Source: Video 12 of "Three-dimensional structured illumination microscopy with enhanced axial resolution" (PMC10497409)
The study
The authors develop hardware and deep learning methods for 3D SIM, a super-resolution fluorescence technique, and try them on bacteria and on fixed and living mammalian cells.

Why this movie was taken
It is a two-colour live test of the deep learning processing, which is meant to denoise low-light 3D SIM volumes and sharpen them along depth. The cells are living human U2OS cells expressing LAMP1-EGFP, a lysosomal membrane marker (cyan), and stained with LysoTracker Red, a dye that labels acidic organelles and here marks the lysosome interior (magenta). The movie is a single panel, an enlarged region of a larger recording, shown as maximum intensity projections. No drug or other treatment is described. There are 60 timepoints; the printed clock runs from 0.0 to 1522.2 s, so about 26 s apart. Scale bar 1 µm.

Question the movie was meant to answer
What shapes do the lysosomes take, how do they move or change over the recording, and how is the interior dye distributed relative to the membrane marker over time?

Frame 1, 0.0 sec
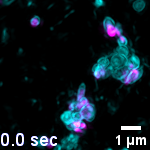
Lysosomes in a living U2OS cell are gathered into two crowded groups, with a few lying alone. LAMP1-EGFP marks each limiting membrane. LysoTracker, a weak base, becomes protonated and trapped where the V-ATPase proton pump keeps the lumen acidic. In other work, lysosomes travel on microtubules by kinesin and dynein, exchange contents through brief or full fusion, and re-form by tubulation and fission; the recording can test which of these happen here and whether the dye follows the membrane.

At this moment the population is heterogeneous. LAMP1 outlines round bodies roughly 0.4 to 0.9 µm across, and one elongated lysosome protrudes from the lower group. Some lysosomes hold strong LysoTracker signal, while neighbours with clear membranes hold little, so they are probably less acidic or took up less dye. Dye often fills only part of an outline, as in the oval lysosome above the upper group, suggesting an uneven lumen, though projection overlap or movement between colour exposures could also offset it. Rings within rings could be internal membranes or lysosomes stacked in depth. Small LAMP1 spots and thin streaks with no detectable dye are probably transport carriers or tubules. Touching membranes suggest clustering, but one frame cannot show fusion.

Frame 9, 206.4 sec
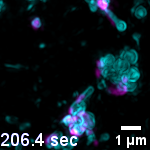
The lysosomes are being pulled and rearranged while staying in clusters, and the clearest case is a tethered pair leaving the upper group. The dye-rich lysosome above that group is joined by a narrow bridge to a small round one, which still touches the group at 155 s but is clear of it by 181 s. By 206 s both have moved away, and their spacing has grown from about 1.0 to 1.4 µm, so the LAMP1-lined tube between them is being stretched. Opposing motor forces on microtubules are the likely cause; whether the lumens connect is unresolved. LysoTracker lies along the bridge, but the terminal lysosome shows almost none from about 103 s. The dye spot over it at the start is weak evidence that it once held dye: its partner's dye was then displaced from its membrane by about 0.4 µm, so the spot may have been bridge dye. By 103 s, dye-poor lysosomes also lie beside the dye-rich one.

The lower group's protrusion tilts and lengthens to about 1.2 µm, its tip poor in dye. The isolated lysosome barely moves and keeps its dye, so these movements are local. Dye lying outside the upper group's membranes favours movement between colour exposures over leakage, so partial filling elsewhere needs caution.

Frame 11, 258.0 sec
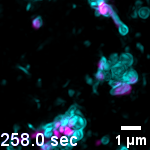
The lower group is remodelling quickly, while the tethered pair stays linked. By 232 s the group has spread out, and its protrusion looks like a rod-shaped lysosome on a narrow neck, with dye confined to the base. By 258 s the group is compact again and has shifted about half a micrometre away from the upper group, and the rod is no longer recognisable. It may have retracted, been pulled into the group or moved off; with 26 s between volumes, fusion cannot be claimed. Motors pulling on clustered lysosomes probably drive these changes.

The tethered pair shifts back toward the upper group as a unit, its spacing nearly constant, so the tube is a real mechanical link. LysoTracker now runs within the tube but stops near the terminal lysosome, suggesting a restricted lumen or a less acidic end compartment.

In the upper group, the dye that lay outside membranes now largely overlaps a flattened lysosome about 1 µm long, supporting the exposure-offset explanation.

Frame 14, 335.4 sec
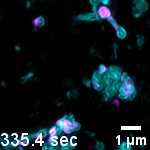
The upper group is rearranging by lysosomes sliding around one another. Its flattened, dye-rich lysosome moves from the lower edge to the side by about 310 s. By 335 s the group has drawn into a compact mass, with LysoTracker in an oval body on that side, probably the same lysosome. LAMP1 membranes are layered around it, but packing or depth overlap explains this as well as fusion does.

A thin, dye-free LAMP1 stalk reaches from this group toward the tethered pair at 284-310 s and stands apart by 335 s. It could be a tubule that pinched off, or a carrier the group moved away from.

The tethered pair keeps its tube and its spacing of about 1.4 µm, and its terminal lysosome stays dye-poor, so any lumenal connection is not equalising the dye. The dye-poor lysosomes already gathered beside the dye-rich partner extend within one interval into an elongated, dye-poor tubule or lysosome about 1 µm long, so this is probably a shape change rather than a new arrival.

The lower group thins into a chain by 284 s, probably because members are transported away or out of view.

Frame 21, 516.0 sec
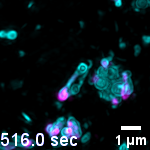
The tethered pair is transported as one linked assembly, making the fastest movement in this interval. It stays near its starting place until about 387 s. Its dye-rich end then swings round, travels about 2.5 µm between 413 and 464 s, and draws alongside the upper group. The dye-poor end jumps about 1.4 µm between 413 and 439 s, from one side of its partner to the other, and then follows behind; its identity across that jump rests on the tether. Motors probably pull harder on the dye-rich end, and the link lengthens from about 1.4 to 1.7 µm without breaking. The elongated dye-poor neighbour travels too, joined by a thin LAMP1 strand, so it is probably attached. After prolonged connection the ring-shaped end still lacks dye. Throughout the run LysoTracker lies ahead of the membrane in the direction of travel, so the dye exposure probably follows the LAMP1 exposure, and dye outside an outline here reports motion.

The isolated dye-positive lysosome smears at 361 s and is gone by 387 s, probably carried away, while a dye-free LAMP1 dumbbell arrives nearby and persists.

The upper group loosens into separate rings, favouring packing over fusion for its earlier layering; dye-rich members sit at its rim. The lower group's chain gathers into two lobes.

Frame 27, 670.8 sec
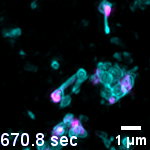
The tethered lysosomes now remodel in place rather than travel. The assembly pivots but keeps its length of about 1.7 µm, and a faint LysoTracker core runs along its narrow tube. The ring-shaped end still lacks dye, so a barrier to content exchange or a less acidic end remains likely. The strand joining that ring to the dye-poor neighbour is continuous at 645 s but has a gap at 671 s, leaving a stub. This probably reflects fission, though a very thin link could go undetected.

Two other lysosomes show how such asymmetry may arise. A dye-rich one that enters above the upper group by 542 s carries a dye-free LAMP1 bulb at 568-619 s, is compact at 645 s, and by 671 s projects a bulb-tipped LAMP1 tubule about 1 µm long; LysoTracker stays in the body each time. A small dye-positive lysosome at the upper group's rim extends a dye-free tubule of about 1 µm by 568 s, which is short at 593 s and gone by 619 s. Motors probably pull out membrane with little acidic lumen. In autolysosome reformation elsewhere, the kinesin KIF5B helps drive such LAMP1-positive tubules (PMC6697732), but this movie does not show whether these belong to that pathway.

The upper group shuffles, with its dye still at the rim; the lower group opens into an arch and regathers.

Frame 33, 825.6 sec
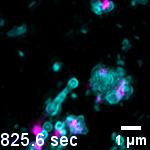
The tethered assembly holds nearly still until 800 s, then is pulled abruptly toward the lower group. While it is parked, its link widens, and by 722 s LAMP1 shows two parallel lines around a LysoTracker core. This suggests a hollow tube, although the broken strand's stub folding against it could give one of the lines. The dye-poor neighbour rounds into a ring against the dye-rich end, and by 800 s that ring bears a fine LAMP1 tail pointing along the coming movement, probably where motors were pulling. By 826 s the ring end and tube have shifted roughly 0.5 µm, but LysoTracker lies over 1 µm beyond the tube's base, smeared back toward it. A ring, probably the neighbour, lies beside the dye. The dye lies ahead in the direction of travel, as during the earlier run, so fast travel between colour exposures is likeliest; the dye-rich body could instead have detached. The apparently empty tube is therefore not evidence of dye loss.

The broken strand becomes separate LAMP1 fragments by 697 s, and one stays nearly in place as the assembly leaves, strengthening the case for fission.

The bulb-tipped tubule above the upper group is gone by 697 s, replaced by a compact dye-poor lobe against the body. It probably retracted, so this tubulation produced no visible daughter. The upper group stays packed.

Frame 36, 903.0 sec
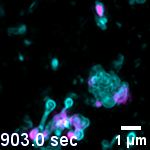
The tethered pair comes to rest at the lower group with its link intact. The ring end travels about 1.4 µm by 851 s, then slows sharply, and the tube again ends at a dye-rich body about 1.7 µm away. This supports rapid movement between exposures at 826 s over detachment. The tube narrows again to about 0.2 µm, perhaps under tension. LysoTracker lies along it at 851 s but is scarcely visible there by 903 s, while the ring stays dye-poor.

A second tethered lysosome appears beside it. An oval, dye-poor ring lies close to a dye-rich mass at 851 s; by 877 s a short neck joins them, and by 903 s the neck has lengthened, with LysoTracker reaching into it but not clearly into the ring. Partial fission, tubulation or contact under tension could produce this. The ring could be the first pair's former dye-poor neighbour or a member of the lower group; both lay nearby at 826 s.

Above the upper group, the dye-rich body swings to the far side of its dye-poor lobe, and a waist forms between them, but the two stay in contact. The upper group stays packed, its dye at the rim.

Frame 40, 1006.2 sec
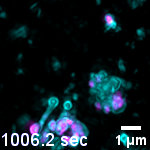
The second tethered lysosome keeps its link while barely moving, but little dye reaches its ring. LysoTracker fills its neck up to 929 s; by 955 s the neck is short and mostly LAMP1 alone. At 1006 s LAMP1 dims just beside the dye-poor ring, but no further than it did in the plainly visible neck at 903 s, so this is not evidence of fission. The first pair keeps its 1.7 µm tether, with patchy dye returning to the tube but not the ring, so a lumenal barrier or a less acidic end remains likely. Two dye-poor ends held on dye-bearing partners suggest that such uneven links are not a single accident.

Above the upper group, the dye-rich body and its lobe are stretched furthest apart at 929 s, still touching, and are drawn together again by 955 s. At 929 s an empty LAMP1 ring marks the body's place while dye already sits by the lobe, fitting rapid return between exposures.

The lower group opens into an arch of dye-filled lysosomes. The upper group stays packed but reshuffles: its large dye-rich member shifts along the rim, and another dye spot appears nearby by 1006 s, of uncertain origin.

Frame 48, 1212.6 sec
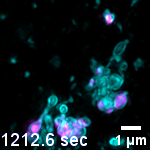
A large dye-poor lysosome is travelling in and reaching the upper group. It comes into view beyond the group by 1135 s and is a rounded body about 0.8 µm across at 1161 s. By 1187 s it has moved about 1.2 µm closer, probably on a microtubule. By 1213 s it lies just outside the group as a spindle about 1 µm long with pointed ends, and a thin LAMP1 strand runs from its base toward the group. Its LAMP1 signal stays similar as it approaches, which supports one lysosome, although identity across the 26 s gap is inferred. The pointed shape suggests pulling at both ends; whether the strand is a tubule from the lysosome, one from the group or an adhesion is unresolved. It carries no detectable LysoTracker before it touches the group, so it was already poorly acidic or poorly loaded rather than losing dye there. The group meanwhile loosens, with small rings at its upper side.

The second tethered lysosome keeps a visible neck as the lower group's arch closes into a compact mass. Its ring remains dye-poor, as does that of the first pair, still about 1.7 µm from its dye-rich body. Nearby, a fine dye-free LAMP1 tubule appears by 1187 s.

Above the upper group, the dye-rich body and its lobe shift around each other without separating.

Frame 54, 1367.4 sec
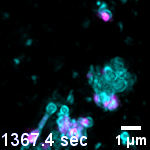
The upper group takes in the dye-poor lysosome that had arrived beside it. The spindle stays stretched at 1238 s, rounds up by 1264 s, moves about 0.4 µm inward by 1290 s, and is lost among tightly packed LAMP1 rings by 1341 s. Shortening of the strand between them or continued motor transport could draw it in. Joining the cluster is clear, but fusion is not: the group still looks like many separate rings, and a lysosome without dye cannot report mixing of contents. The cluster can therefore gain members from outside as well as reshuffle those it has.

At the rim, the large LysoTracker-filled lysosome rounds up by 1290 s, but its dye breaks into several patches beside smaller dye-positive bodies by 1341 s. Fission is possible, but crowding, rotation and movement between exposures fit equally well.

The first tethered pair shifts about 0.4 µm and keeps its link, now roughly 1.8 µm long. LysoTracker fills much of the tube by 1367 s yet stops short of the ring, placing the probable barrier or drop in acidity near that end. The second ring also stays dye-poor, while its neck shortens until it nearly touches the lower group.

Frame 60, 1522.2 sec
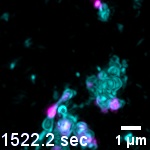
The first tethered pair, parked for most of this interval, is suddenly transported again while still linked. Until 1496 s its ring stays dye-poor, and LysoTracker fades from much of the tube, so dye enters the link only variably. Dye beside the tube at 1496 s suggests motion is beginning. By 1522 s the dye-rich body has moved about 1.5 µm in the ring's direction, and the ring has become an elongated end, probably under motor pulling. LysoTracker now overlaps that end, but it reaches only about 1.2 µm from the body's centre, as it did at 1367 s. The whole dye pattern has therefore probably run ahead of the membrane between exposures, and the barrier need not have opened. The empty LAMP1 teardrop behind the dye lies about 1.9 µm from the elongated end, so it is most likely the body's own outline moments earlier.

Above the upper group, the dye-rich body repeatedly shifts around its lobe, and by 1522 s both are drawn away from the group, with the dye ahead of the membrane. In the upper group, the rim dye gathers into one main body again, weakening my suggestion of fission. The second ring stays dye-poor and attached as the lower group loosens into separate dye-filled bodies.

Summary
Lysosomes in this cell behave as a mechanically linked but chemically uneven population. LAMP1 marks their membranes and LysoTracker their acidic lumens, and motors on microtubules probably supply the pulling forces. By 181 s, a dye-rich lysosome and a small partner had left the upper group, joined by a LAMP1-lined tube. The pair moved about 2.5 µm between 413 and 464 s, was pulled to the lower group at 800-851 s, parked there, and moved again by 1522 s. Its link stretched from about 1.0 µm at the start to 1.4 µm by 258 s and 1.7 µm from 516 s, without breaking. A second tethered lysosome appeared by 877 s and stayed attached. Dye-free tubules were temporary: one on the upper group's rim at 568 s was gone by 619 s, and a bulb-tipped one at 671 s was gone by 697 s. A large dye-poor lysosome travelled in from outside at 1135-1213 s and joined the upper group by 1341 s. The upper group reshuffled but stayed clustered, while the lower group repeatedly spread and regathered. One strand probably underwent fission at 671-697 s. No fusion could be established.

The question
The movie answers it partly. Shapes and movements are clear: lysosomes form rings, ovals, rods, tubules and tethered pairs, cluster persistently, and alternate between parking and abrupt travel (335.4, 825.6 and 1006.2 s). Dye differences between lysosomes are also clear. Many membranes hold little LysoTracker throughout, while neighbours remain bright, and dye can enter a tube without visibly filling its end (335.4 s). Dye position within a moving lysosome is not reliable: over the recording, dye matches the next LAMP1 volume better than the previous one, so it is probably recorded later and runs ahead of the membrane during travel (412.8, 825.6 and 1522.2 s). The 26 s sampling and lack of a lumenal transfer test leave fusion, fission and content exchange unresolved.

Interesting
First, the pair's terminal lysosome showed almost no dye from about 103 to 1496 s while its partner remained bright and dye reached partway along the tube. Whether it held dye at 0 s is uncertain. A barrier or local pH difference could maintain this; the asymmetry is well supported, the mechanism is not. Small pores joining late endocytic organelles are known in HeLa cells (PMC8186482), so a narrow opening is plausible. Photoactivating a lumenal cargo, with ratiometric pH imaging and simultaneous two-colour capture, would separate them.

Second, the upper group's LysoTracker-rich members stay at its rim, around dye-poor membranes (0.0 to 1522.2 s): in projection, the inner half of its radius holds about 2% of the dye but 24% of the LAMP1 signal. This could reflect sorting by age or degradative activity. I am confident of the pattern in projection, less so in depth. Single optical sections with a cathepsin activity probe and labelled microtubules and ER would test it.

Third, the dye-poor tethered end shows LAMP1 signal inside its ring (825.6 and 1006.2 s). It could be an internal vesicle, but reconstruction could also create it, so confidence is low. Raw-data comparison and correlative electron microscopy would decide.

